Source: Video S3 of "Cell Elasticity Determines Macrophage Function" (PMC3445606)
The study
The authors culture macrophages on polyacrylamide gels of different rigidity (about 1.2 kPa, like normal lung, up to 150 kPa, like fibrotic tissue), or treat them with LPS, IFN-γ, stretch or cytoskeletal inhibitors. They measure cell mechanics, actin, uptake of particles and cytokine release.

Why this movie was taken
It is one of three movies of live murine macrophages (the mouse line used in the paper is RAW 264.7) on gels of different rigidity. This one shows untreated cells, as far as stated, on a more rigid gel (76.8 kPa) with beads present. It is a single panel of grey transmitted-light images with no fluorescent marker. The paper's uptake assays use latex beads; the bead type, size and coating in this movie are not stated. The black arrow was added by the authors and points towards the upper side of the left-hand cell. Scale bar 10 µm. No clock is printed and the frame interval is not stated; about 87 of the 261 frames are distinct, so images repeat.

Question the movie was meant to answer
How do the macrophages' outlines and surfaces behave over time on this gel, and what happens, if anything, between the cells and nearby beads?

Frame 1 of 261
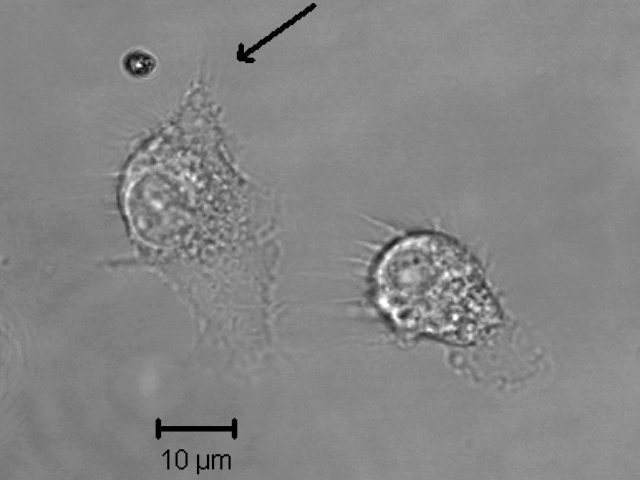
Two macrophages are attached to a stiff gel, and both look polarised. Macrophages crawl and sample their surroundings by polymerising actin into flat lamellae and thin filopodia, while myosin contraction pulls in the rest of the cell. When receptors bind a particle, actin can drive membrane around it to form a phagosome. Substrate stiffness feeds into this machinery through adhesions, and other work links stiffer substrates to more spreading and higher tension. The movie probes how these cell edges behave at 76.8 kPa and whether they engage a bead.

The cell nearer the bead is well spread: its nucleus, with nucleolus-like bodies, and its granular, vesicle-filled cytoplasm grade into a thin lamella away from the bead, while a narrow, ruffled protrusion tipped with fine spikes rises beside the bead. The neighbour is more compact and thicker, with a strongly refracting rim, and it spreads a thin lamella from one end only. Hair-like processes fringe its opposite side; they could be exploring filopodia or retraction fibres left by a withdrawing rear, which only their movement can settle.

The presumed bead material is a dark, slightly oval body about 4 µm across with its bright halo, so it could be one bead or two seen almost end-on. It lies several micrometres from the protrusion's tip with no visible body contact, so uptake has not begun. A faint filopodium could still reach it undetected.

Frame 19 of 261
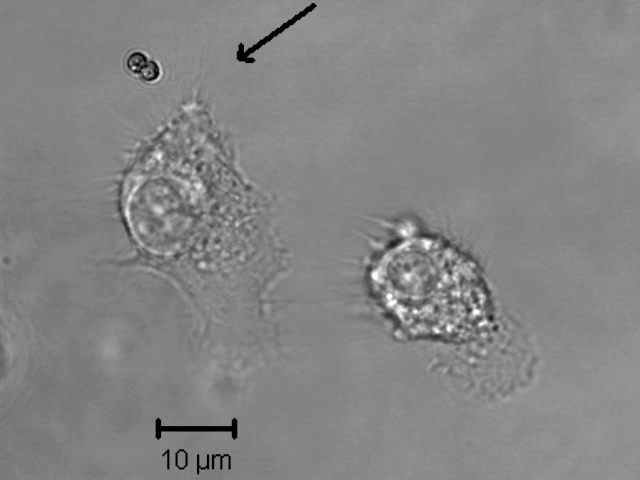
The bead-side cell is pulling in its narrow protrusion. Its ruffled tip withdraws about 2.5 to 3 µm toward the nucleus and broadens, while fine processes remain beyond it. Those left-behind processes suggest retraction fibres anchored to the gel. Actomyosin contraction exceeding actin-driven extension would explain the withdrawal, and the scalloped edges of the opposite lamella, curving between apparent anchor points, fit a membrane under tension.

The neighbour's rear fringe stays put and its body does not advance, so its hairs remain ambiguous. Its lamella remodels instead, losing ground on one side while spreading on the other. A small rounded bump grows from its upper margin; it could be a bleb, where pressure pushes out weakly attached membrane, or a ruffle.

The bead material resolves into a touching pair, each bead a little over 2 µm across. The pair keeps turning and jumps about 1 µm from one distinct image to the next, ranging over nearly 3 µm before ending close to where it began. That back-and-forth wander is what free Brownian motion would give and shows no sign of a tether. Neither cell visibly engages it.

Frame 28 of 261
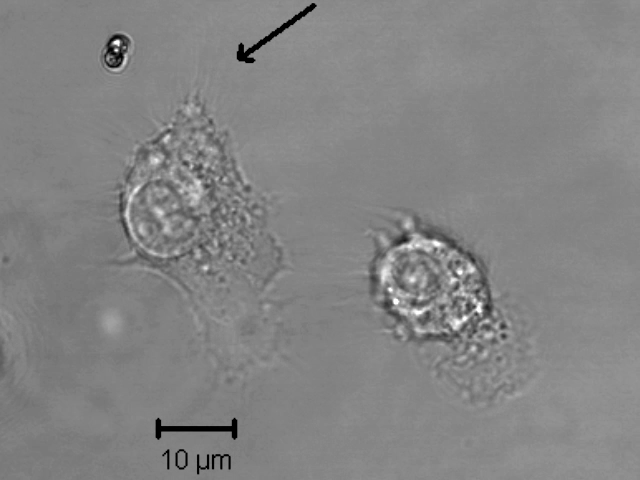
The bead pair is still loose in the medium: it tumbles, its two members going in and out of focus, and drifts about 4 µm farther from the macrophage. Diffusion or slight flow in the medium would suffice, so no capture has begun.

The bead-side cell has stopped pulling in its protrusion. Its tip and nucleus hold nearly still and the fine processes beyond the tip persist, so contraction and adhesion are probably balanced for now, while small ruffles and granules keep shifting.

The neighbour is moving contents toward its lamella. Dark granules and vesicles gather at the lamella's base and enter it, while the far edge barely advances. Contraction of the body could push cytoplasm forward, or motors could carry the vesicles. Its rounded bump has given way to narrower, finger-like projections, which favours an actin-based ruffle over a simple bleb, though focus limits that reading.

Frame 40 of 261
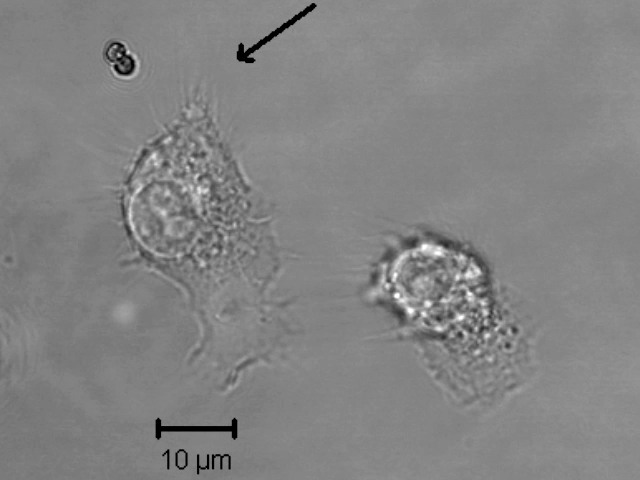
The neighbour is shifting its body into its lamella. Its nucleus moves about 1.5 µm that way and granular cytoplasm spreads across the lamella's base, blurring the sharp boundary there, while the far edge gains almost nothing. Myosin contraction at the rear probably squeezes the cell forward over a front already stuck to the gel. The projections on its upper margin shorten, and a blunt bulge near the lower rear becomes a tapered process as the body draws away. That favours retraction fibres for at least part of the fringe, although filopodia may be mixed in.

The bead-side cell holds its nucleus and narrow protrusion nearly still but reworks its opposite lamella. Late in the interval, sharp ridges appear along the margin and between concave edges, suggesting actin-driven ruffles or membrane buckling where adhesion is weak; a slight focus change could exaggerate them.

The bead pair keeps tumbling roughly 10 µm from the protrusion, without net approach or visible contact.

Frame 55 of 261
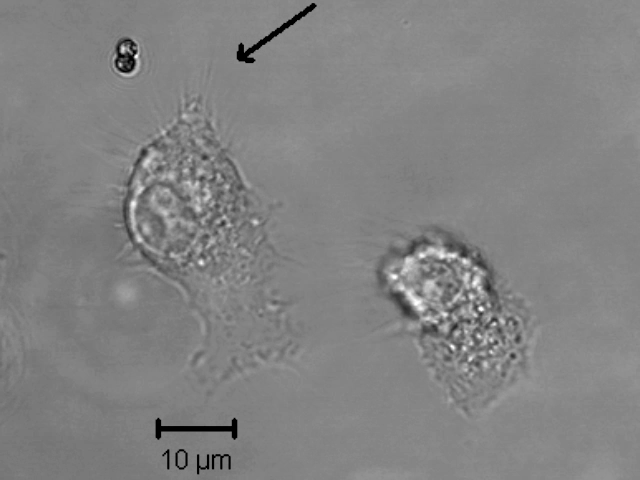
The neighbour keeps shifting its body into its lamella. Its rounded rear withdraws about 1.5 µm and its nucleus follows, while granules and vesicles spread from the lamella's base toward its middle. The front is mostly being reshaped: its broad edge draws into a blunt point that gains perhaps 1 µm. This strengthens the case for rear contraction driving cytoplasm over an adhered front, although motor transport of the vesicles could contribute. The tapered process behind it shortens as the rear withdraws, as expected of a retraction fibre.

The bead-side cell stays in place and loses the sharp ridges along its opposite lamella late in the interval, leaving small, irregular ruffles. Such short-lived folds fit membrane ruffling or buckling better than lasting structures, though a small focus shift may add to the fading.

The bead pair turns and drifts only about 1 µm. Fine processes fan out toward it without visible contact, so capture still has not begun.

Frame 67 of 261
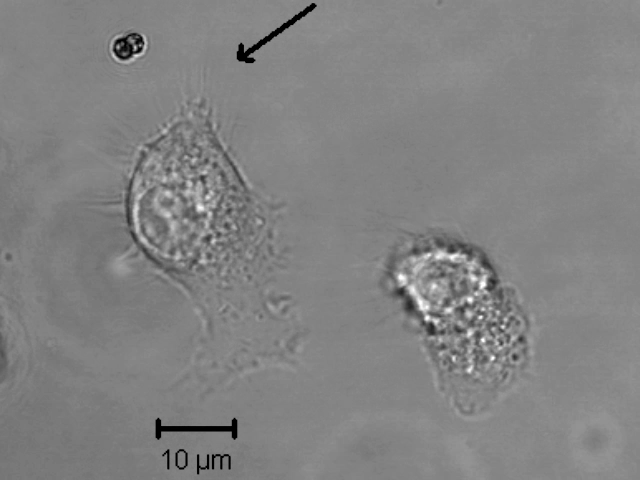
The neighbour is still crawling by drawing its rear into an adhered front. Its thick rear margin withdraws another 1 to 1.5 µm, and the tapered process behind it becomes indistinct, as expected if a retraction fibre shortens or detaches. Granules crowd the base and flank of the lamella but leave its tip clear; a dense actin meshwork probably excludes organelles there. The blunt point rounds into a smooth lobe with little net advance, so the cell is reshaping its front more than extending it.

The bead-side cell keeps its nucleus in place while its narrow tip draws back slightly, by about 1 µm or less, and its flank straightens, consistent with continued tension. Fine processes along its nuclear side look sharper, but focus could explain that.

The bead pair turns without approaching. A separate blurred body, possibly an out-of-focus bead, shifts to the cell's lower nuclear margin and lingers beside spikes there. It could be touching them or merely floating above, so capture remains unproven.

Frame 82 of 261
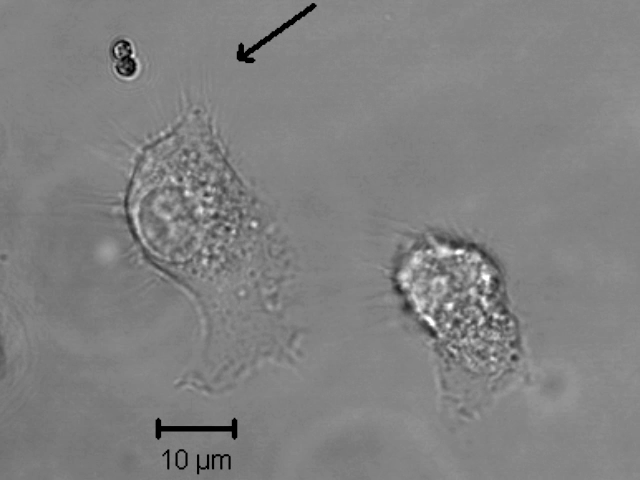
The bead-side cell is tightening around its existing anchor points. Its narrow tip draws back about 1 µm more, its nuclear-side flank hollows into a concave edge, and the opposite lamella gains a smooth arc ending in a ridged front. Curved edges strung between fixed corners fit actomyosin tension held by adhesions, while the ridges suggest renewed actin ruffling, though focus may sharpen them.

The neighbour keeps drawing in its rear, by only about 0.5 to 1 µm. Its granular flank narrows and its smooth front lobe becomes ragged with small folds, so the front is probably retracting locally and ruffling rather than advancing. Long, straight processes stay splayed behind the rear, further supporting retraction fibres.

The blurred body beside the bead-side cell's spikes moves about 3 µm away, so any contact did not hold it. Another blurred body drifts about 9 µm toward the neighbour's lamella. The bead pair turns and comes slightly nearer, but neither cell visibly captures anything.

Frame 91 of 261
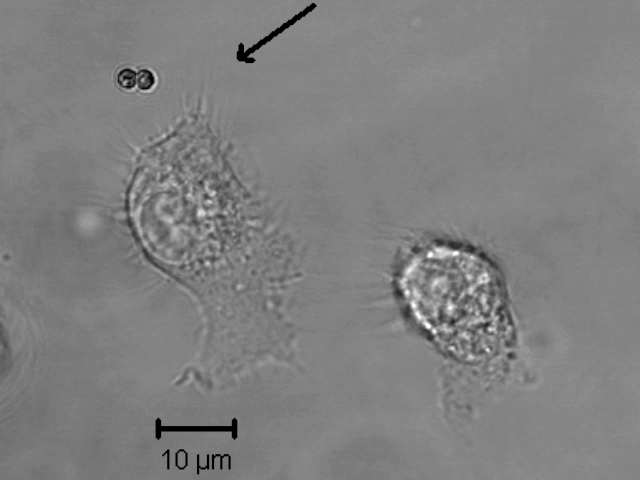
The neighbour is rounding up its body behind a thinning front. The notch where its granular cytoplasm entered the lamella smooths into a convex outline, leaving an egg-shaped, thick body and a pale, ragged lamella whose side margins are hard to follow. Cortical actomyosin tension probably gathers cytoplasm back from the lamella's base while adhesions hold remnants of the front. This reverses the earlier forward flow, so the cell is not simply crawling onto a stable front; a modest focus shift may exaggerate the lamella's fading.

The bead-side cell keeps its nucleus and narrow tip almost fixed. Its opposite lamella bunches into a hooked fold at one corner, probably ruffling or buckling, and short spikes become clearer along its outer flank.

The bead pair tumbles end-on, then lies flat again, moving about 3 µm mostly toward the tip, although roughly 7 to 8 µm still separates them. Its continued rotation favours diffusion or flow over a firm filopodial hold, and no contact or phagocytic cup is visible.

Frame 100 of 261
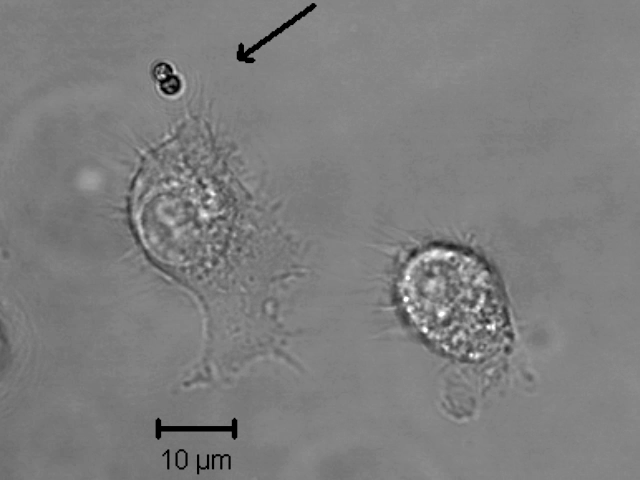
The bead pair has reached the fringe of fine processes beyond the bead-side macrophage's narrow tip, and first contact is now plausible. It travels about 3 µm toward the tip early on, then slows and swings, the nearer bead moving less than the outer one. That pivot would fit a filopodium holding the near bead, but diffusion or drag near the processes could look the same. The cell's tip does not advance to meet it. Roughly 3 to 4 µm still separates bead and cell body, with no phagocytic cup, so uptake has not begun.

The same cell keeps its nucleus in place while its opposite lamella tightens: the hooked corner fold collapses into a stubby spike, the margin hollows between corners, and a small ring forms near the outer flank, perhaps a curling ruffle.

The neighbour stays compact, and its ragged lamella remnant becomes a smooth, rounded lobe, either a folding ruffle or a bleb inflating where the actin cortex has weakened.

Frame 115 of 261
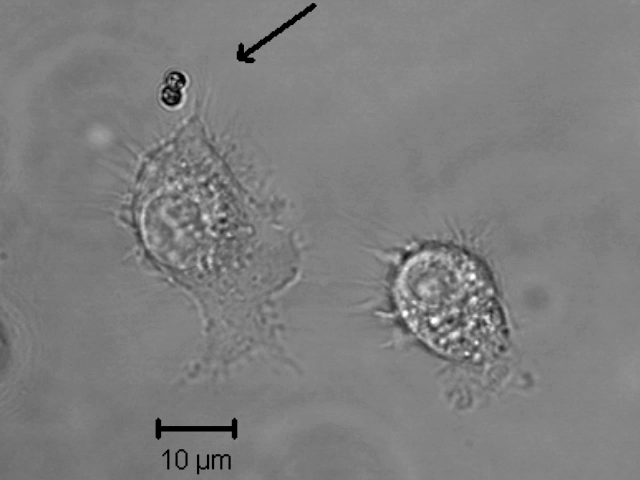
The bead pair stops tumbling while still outside the bead-side macrophage, the first good sign that something holds it. It swings to a new orientation by about frame 106 and then turns by only a few degrees between images, where before it often turned by 20° or more. The near bead moves about 1.3 µm toward the body while the outer one swings about 2 µm around it, leaving a gap of roughly 2.5 to 3 µm. Attachment to a filopodium among the fine processes would explain lost rotation at that distance from the body. No process visibly grips the bead, and contact with the gel or drag near it could also slow the turning. The cell's tip sharpens to a point without advancing, so no phagocytic cup is forming.

The same cell shifts its spreading to the outer flank, where a smooth, rounded sheet with a ridged edge fills in late in the interval, probably by actin polymerisation. Its far lamella draws back 1 to 2 µm at the outer corner and becomes thin and ragged, and the ring and corner spike fade, so the cell may be redistributing membrane; focus may contribute.

The neighbour's smooth lobe crumples into small folds while its body stays compact, which fits a collapsing ruffle or a retracting bleb.

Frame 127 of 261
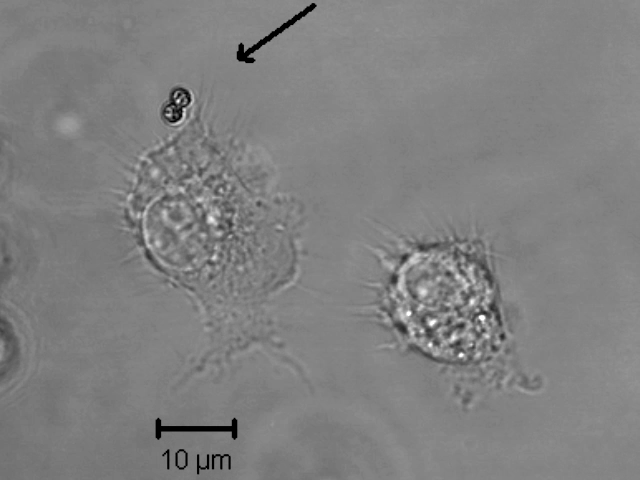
The bead pair is being brought almost to the bead-side macrophage's margin, and capture by a fine process is now the better explanation, though still unproven. The near bead moves about 2 µm inward in a nearly straight run without reversing, its axis turning by little more than 10°, leaving a gap of only about 1 µm beside the narrow tip. A blurred body nearby instead wanders erratically and ends about 4 µm farther away, which argues against a shared flow. Such a directed run argues against free diffusion too. In other macrophages, filopodia bind particles and retract to bring them to the cell surface (reviewed in PMC6032007); no gripping process is resolved here. The cell's tip stays put and no phagocytic cup rises.

The same cell withdraws the middle of its far lamella, hollowing a concave arc between two long, thin processes, as expected when contraction pulls membrane back between adhesions. It also puts out a pale, rounded sheet or ruffle on its upper outer flank.

The neighbour stays anchored and compact, while its frontal folds shrink to ragged remnants and a curled process.

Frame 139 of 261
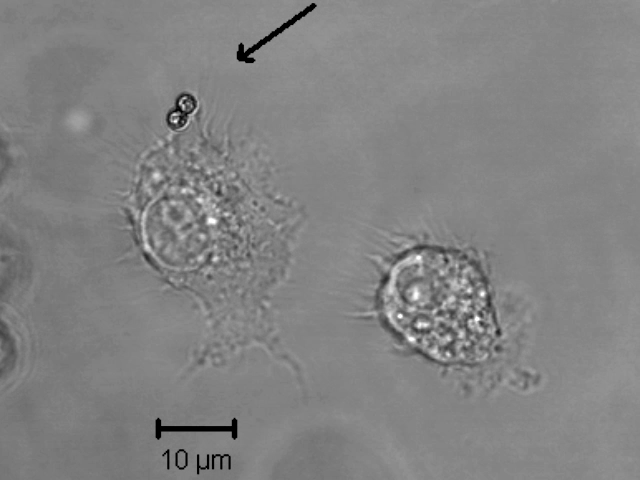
The bead-side macrophage is very probably holding the bead pair. The pair moves inward in small steps, totalling about 1 µm, and still does not tumble: its axis stays within 10° while a nearby blurred body still wanders. Straight inward travel together with lost rotation is stronger evidence for attachment than either alone, and a filopodium shortening by actin retrograde flow and myosin pull could draw it in. The near bead reaches or almost reaches the margin, but no cup surrounds it, so this looks like binding before engulfment.

The same cell draws in its outer flank by about 2 µm, replacing the smooth sheet with a ragged, hollowed edge, while its nucleus stays put. The recent spreading there was therefore transient.

The neighbour's body bulges about 1 µm toward its spiky side, covering the bases of some processes as its nucleus follows and its rim smooths, partly perhaps by focus. This reverses its earlier withdrawal and suggests shifting cortical tension. On the opposite side, a thin, pale sheet becomes clearer, probably a new ruffle.

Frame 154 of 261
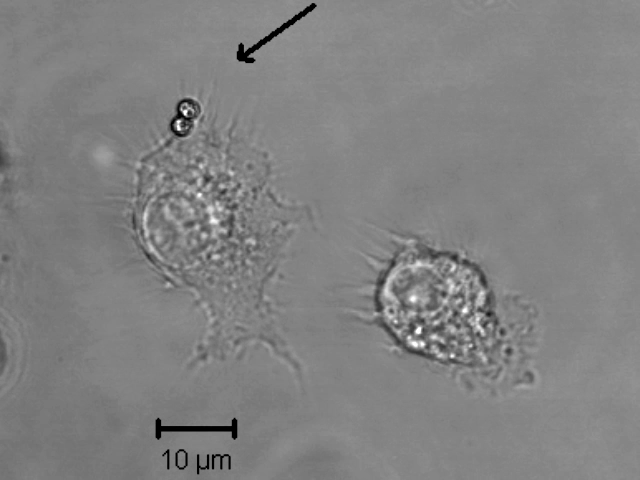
The bead-side macrophage now appears to have the bead pair bound at its margin, still without engulfing it. The pair moves a little under 1 µm further inward and its axis swings only about 10°, while a nearby blurred body wanders more than 5 µm. The near bead meets the end of a newly straightened edge running from the cell's shoulder, as if membrane were strung between an adhesion and the bead contact. That fits receptors linked to contractile actin, although the edge could simply be tightening beneath a bead that lies there. Both beads' centres also brighten steadily from about frame 142, as they did when the free pair tilted out of focus, so the pair may be rising relative to the focal plane as it meets the cell's sloping edge; a small focus change could contribute. No cup rises around either bead.

The same cell tightens elsewhere: its nuclear-side margin smooths, and its outer flank hollows further on either side of a corner that thins into a spike. Cortical contraction between persisting adhesions probably explains both.

The neighbour rounds its lamella-side margin and puts up small projections near its spiky side. Its thin sheet breaks into ragged folds, so it is ruffling there without advancing. Its large vacuoles become less distinct, perhaps through focus.

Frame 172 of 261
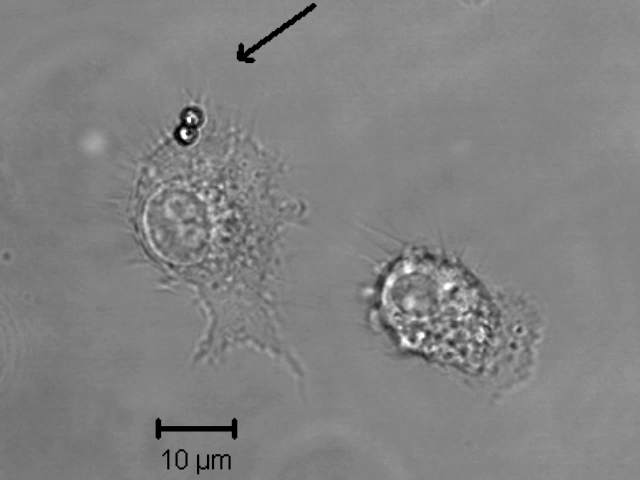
The bead-side macrophage is still drawing the bead pair inward, and the near bead now overlaps its margin. The pair moves about 1 µm toward the body with its axis almost fixed, while the nearby blurred body drifts about 2 µm the other way. This strengthens the case for receptor-bound beads coupled to retrograde actin flow. No cup is visible, and the near bead could be riding on the upper surface rather than entering. The straight edge leading to it fades, perhaps through focus, so it offers less support for a membrane strand under load. On the outer flank, a slender spike curls into a small loop, as a slackening process would.

The neighbour extends its granular body about 1 µm or more over its lamella's base, and the curled folds in front smooth into a broader sheet, suggesting renewed spreading. On its spiky side, several processes fade late as small rounded knobs appear at the rim: probably retracting processes or blebs, though refocusing may contribute.

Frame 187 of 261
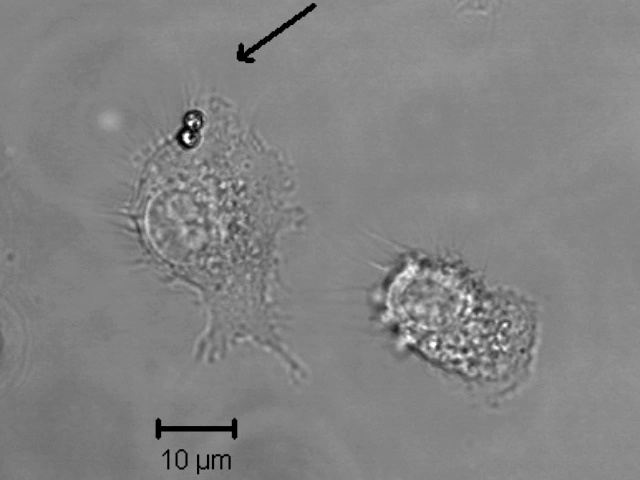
The neighbour is moving its body into its lamella again, faster than before. Its nucleus advances nearly 2 µm, and granular cytoplasm fills the lamella almost to its margin, leaving a notch on the upper flank. The front edge barely moves, so rear contraction probably drives cytoplasm into a sheet that is already attached. Straight processes stretch behind the withdrawing rear, again favouring retraction fibres, although focus has shifted toward the gel and sharpens fine structures.

The bead-side macrophage puts out a thin, ruffled lobe late in the interval, reaching about 3 µm beyond its former upper margin and alongside the bead pair. Actin polymerisation near the bound beads could produce it, but refocusing may reveal part of an existing sheet. The lobe passes to one side without wrapping the beads, so it is not clearly a phagocytic cup. The beads move only about 0.5 µm inward with their axis nearly fixed, consistent with continued attachment rather than completed uptake. The flank's curled loop collapses to a stub.

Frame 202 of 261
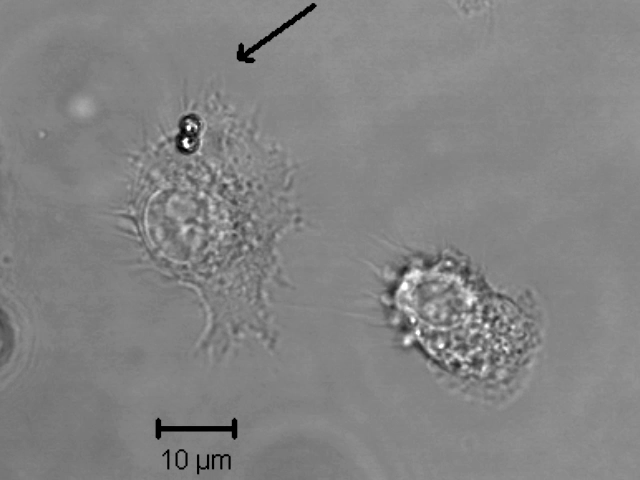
The bead-side macrophage is releasing its far end while drawing the bead pair farther over itself. The long process at the corner of its opposite lamella shortens only slightly at first, then retracts about 5 µm late in the interval. Such an abrupt recoil fits an adhesion letting go under actomyosin tension. The beads move another 0.5 to 1 µm inward, their axis turning by only about 10°, while a free blurred body wanders 3 to 4 µm away. Thin, spiked membrane now lies on both sides of the pair, so the beads sit inside the cell's outline. They could be riding on its upper surface by retrograde actin flow or partly enclosed; without a visible cup or sealed rim, this view cannot show internalisation.

The neighbour keeps crawling: its rear and nucleus advance about 1.5 µm, exposing more straight retraction fibres, and a pale sheet widens along its front and flank. Actin-driven spreading now accompanies rear contraction. A rounded knob at the rear swells and shrinks, favouring a bleb.

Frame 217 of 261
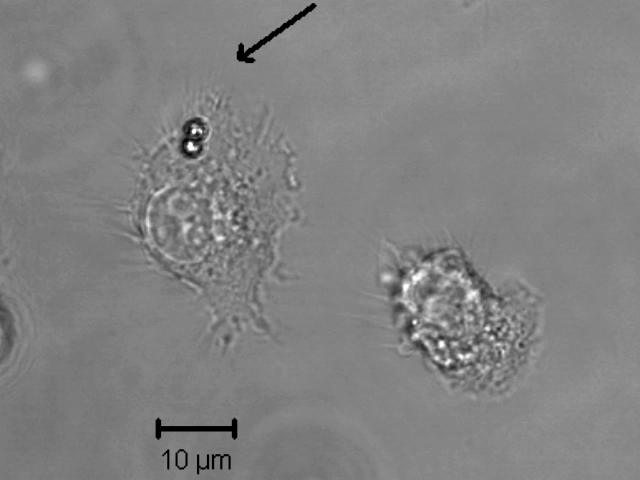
The bead-side macrophage keeps carrying the bead pair inward while gathering in its far end. The beads move another 0.8 to 1 µm toward the nucleus with their axis almost fixed, while a free blurred body wanders about 7 µm away. The nucleus stays put, so the beads move relative to the cell rather than being carried by a shift of the whole body, which supports attachment to retrograde actin flow. No cup or closing rim appears, so surface riding and partial enclosure both remain possible.

The same cell's tail narrows and shortens by 1 to 2 µm, and its long curved edge beside the nucleus straightens, as expected if adhesion loss lets actomyosin tension pull it in. Its outer flank gathers into a sharper ridge, probably ruffling, although focus contributes.

The neighbour stops advancing its front. Its thick body rounds up and the flank notch deepens, leaving a thinner, still granular lamella whose lower edge retracts slightly. Cortical contraction is probably drawing cytoplasm back again, so its crawling remains intermittent.

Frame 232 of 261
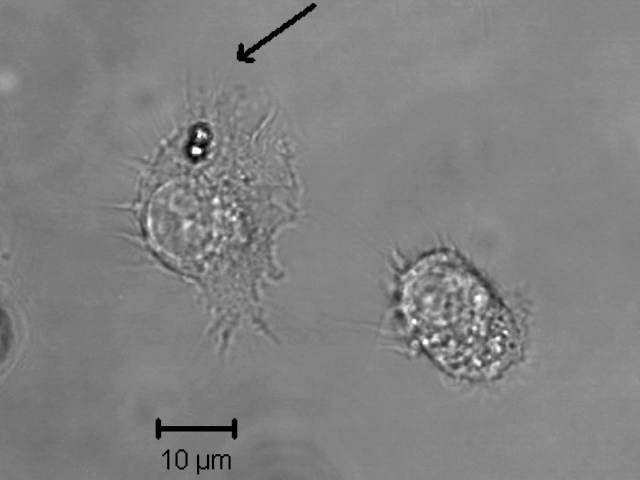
The neighbour is rounding up by absorbing most of its lamella into its thick body. The flank notch fills in and the granular front draws back about 2 µm, leaving a smooth oval with only a thin, ragged fringe, while the rear margin hardly moves. Cortical actomyosin tension, together with loosening front adhesions, probably pulls the sheet in and thickens it. This is therefore a failed advance rather than a forward step. The rounded rear knob fades, as a retracting bleb would, though focus may contribute.

The bead-side macrophage carries the bead pair almost 1 µm farther inward, obliquely toward its granular cytoplasm, with the pair's axis nearly fixed and the nucleus in place. A free blurred body wanders about 4 µm, so retrograde actin transport of bound beads remains the best explanation; internalisation is still unproven. Its outer flank develops straight ridges and a deeper concave notch beside a hooked corner, fitting ruffling or buckling under tension, while the tail stays anchored by two spread processes.

